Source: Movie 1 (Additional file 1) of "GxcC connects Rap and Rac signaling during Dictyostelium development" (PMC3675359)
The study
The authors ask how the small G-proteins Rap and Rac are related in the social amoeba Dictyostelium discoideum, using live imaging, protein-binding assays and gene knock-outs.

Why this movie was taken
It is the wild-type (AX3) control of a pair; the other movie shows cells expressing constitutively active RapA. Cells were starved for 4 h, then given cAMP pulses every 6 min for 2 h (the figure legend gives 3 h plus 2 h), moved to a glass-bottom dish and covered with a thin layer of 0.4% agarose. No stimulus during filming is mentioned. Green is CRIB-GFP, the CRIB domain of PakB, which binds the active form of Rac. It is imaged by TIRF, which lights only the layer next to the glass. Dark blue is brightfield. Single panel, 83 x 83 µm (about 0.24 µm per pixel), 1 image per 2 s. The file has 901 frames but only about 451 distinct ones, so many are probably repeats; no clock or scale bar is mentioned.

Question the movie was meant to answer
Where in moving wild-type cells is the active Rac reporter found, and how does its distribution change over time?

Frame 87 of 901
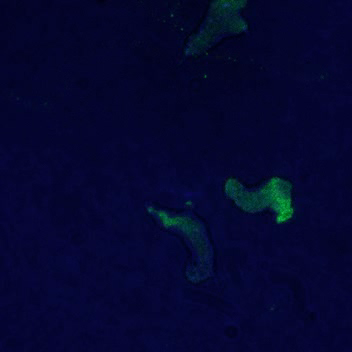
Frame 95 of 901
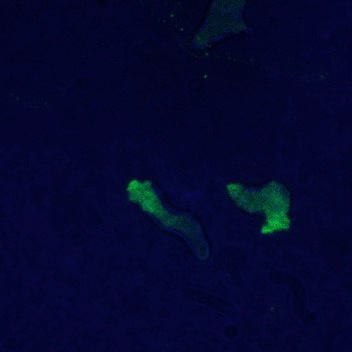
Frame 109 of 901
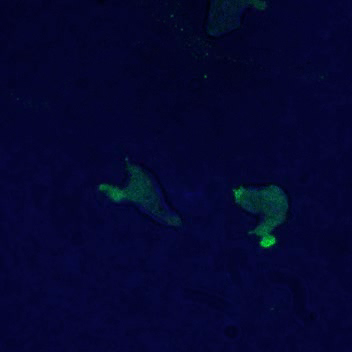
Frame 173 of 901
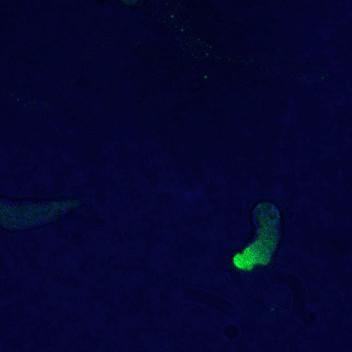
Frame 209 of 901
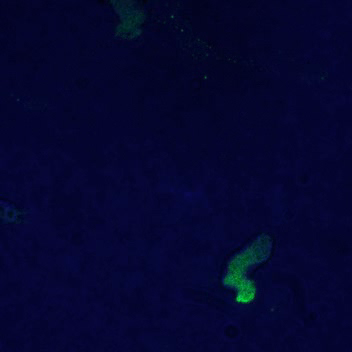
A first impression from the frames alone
A retained, nearly unlabelled spike becomes the site where active Rac restarts. Seen: the front's reporter peak nearly disappears while the body signal holds (notes: about frames 133-145). The old tongue persists as a thin spike, which then regains reporter, becomes a bright wedge by frame 155 and a broad intense lobe by frame 173. Known: Dictyostelium cells keep front-rear polarity through myosin II, Ras/PI3K and cytoskeletal cues. Inference: a leftover protrusion may store the location of the front after detectable Rac activity is gone, through residual actin, curvature or adhesion. A global front-rear bias could give the same restart. Similar same-end restarts near frames 225 and 433 make it worth measuring.

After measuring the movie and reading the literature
Dimmed cell spike lights up again once
In one crawling amoeba, the signal for active Rac at the front faded for about 16 seconds while a thin spike of the old protrusion stayed in place and then lit up again, but leftover spikes usually did not do this, and return of activity to a recent site is already known.

First, what fails. The idea that leftover spikes attract the next burst of Rac needs enrichment over many events, and that test came out null: 1 of 6 recently bright thin remnants re-lit in this movie, and 3 of 36 in the active-RapA movie, none of which survived viewing. Ordinary edge that had been bright re-lit at least as often. With six cases the interval is 0.4-64%, so a weak effect in wild type is not excluded. F-actin co-imaging, confocal and spike removal cannot be run here.

What is seen is one event in one cell. The front reporter fell for about 16 s (frames 133-147) while the body held steady. A strip of the earlier tongue, about 3 pixels wide, stayed with a nearly motionless tip. Its outer part then rose 2.4-fold at 145 and 3.8-fold at 147, while its own base and the neck rose only at 149. A wedge followed by 151-155.

Several results go against the first reader's account. The base of a second remnant, left by a lobe to the right, brightened at the same time or slightly earlier, and a looser detector placed the onset near the neck. The spike is therefore early, not proven first. The front flashed at 139 and stayed above body level. The spike's signal is compatible with body-level reporter in a thin object, and a little of its rise may be widening. The broad lobe at 173 came largely from a new side bud. The two supporting cases the reader named are not restarts after a dip.

The order tongue, right-hand lobe, return to the tongue's site after about 22-24 s fits published memory of position, in which a third pseudopod starts where the first did. The nearest paper describes Ras patches that vanish and return at the same place in a kept pseudopod. I favour this account for this event at about 0.6; the cause is untested. General front activity is next. TIRF lift-off may contribute: detached spots show lobes landing from above, and compressed brightfield gives only weak evidence against it.

The source paper reports one stable patch per cell and does not mention this; Figure 1A has 72 s spacing, Figure 2 shows other reporters, and the supplement has biochemistry. What is new is small: a single return seen with a Rac reporter inside an anchored remnant, plus a looser case at 533-565.

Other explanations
1. The spike itself is the landmark (residual actin, curvature, adhesion). Needed tests: enrichment over many events (run, came out null), co-imaging and spike removal (cannot be run). For: the spike leads its own base; fixed tip; a retained stub and arm re-lit at 547-565. Against: 1 of 6 recently bright thin remnants re-lit in the main movie (95% CI 0.4-64%; P = 0.45 for at least 1 at the edge rate of 0.095), and 3 of 36 in Movie 2 before viewing, 0 of 36 after. Remnant pixels re-lit at 0.051 against 0.095 for edge in the main movie and 0.055 against 0.124 in Movie 2; at the stricter threshold in the main movie 0.069 against 0.075. The other remnant in the same cell was absorbed. About 0.1.
2. General front bias or residual front activity: the whole front lights at 149 and neck and base never fell to body level. It explains the end of the cell, less well the narrow strip. About 0.2.
3. TIRF geometry: the tongue lifted and landed again. For: detached islands at 125, 403, 533, 795, 815 and 873 show lobes entering the lit layer. Against: brightfield shows no wide tongue beyond the green contour at 137-147, weak because the file is compressed. Needs confocal, so open. About 0.1 as sole cause; partial contribution not excluded.
4. Bleaching, saturation, repeated frames: not supported.

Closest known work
Nearest: PMC3127810 (opened, passages). Same: a signalling patch appears, disappears and reappears at one place in a maintained Dictyostelium pseudopod. Differs: RasGTP, chemotaxing cells, no thin remnant.
PMC7877599 (opened, passages): memory of position on the same time scale, at or below SCAR/WAVE; retracting pseudopods stand still for 4-20 s. Differs: shape tracking, no Rac reporter or remnant test.
PMC3310873 (opened, passages): excitable cortex with local memory, and more excitable convex membrane left by pseudopods; close to the landmark idea.
PMC2668753 (opened, passages): pseudopod splitting; new pseudopods often start slender and widen.
PMC6926487, PMC7465517, PMC7425996 (opened, passages): Rac at the rear without WASP; memory review; adhesion and SCAR phosphorylation. None describes this event in the passages read.
What is left as new: the same return, seen once with a Rac reporter inside a thin anchored remnant.

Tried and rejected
Event detectors in checks put 0-2 of 15-51 main-movie restarts on remnants, and 6-13 of 155-156 in Movie 2 against 25-36 expected; they miss or barely miss the known event, so they are not used as evidence either way. The fate test recovers the known event; it misses wide arms and touching cells make Movie 2 rough. In Movie 2 and main, remnants not recently bright re-lit in 14 of 189 and 1 of 41. By eye, unblinded, about 5 of 13 dips restarted on a retained protrusion of any width and about 8 did not. The first reader's cases near 225 and 433 are not restarts after a dip: the front stayed lit. My earlier wording that most other restarts were at the same end was not measured and is withdrawn, as is 'spike first' for the whole front.

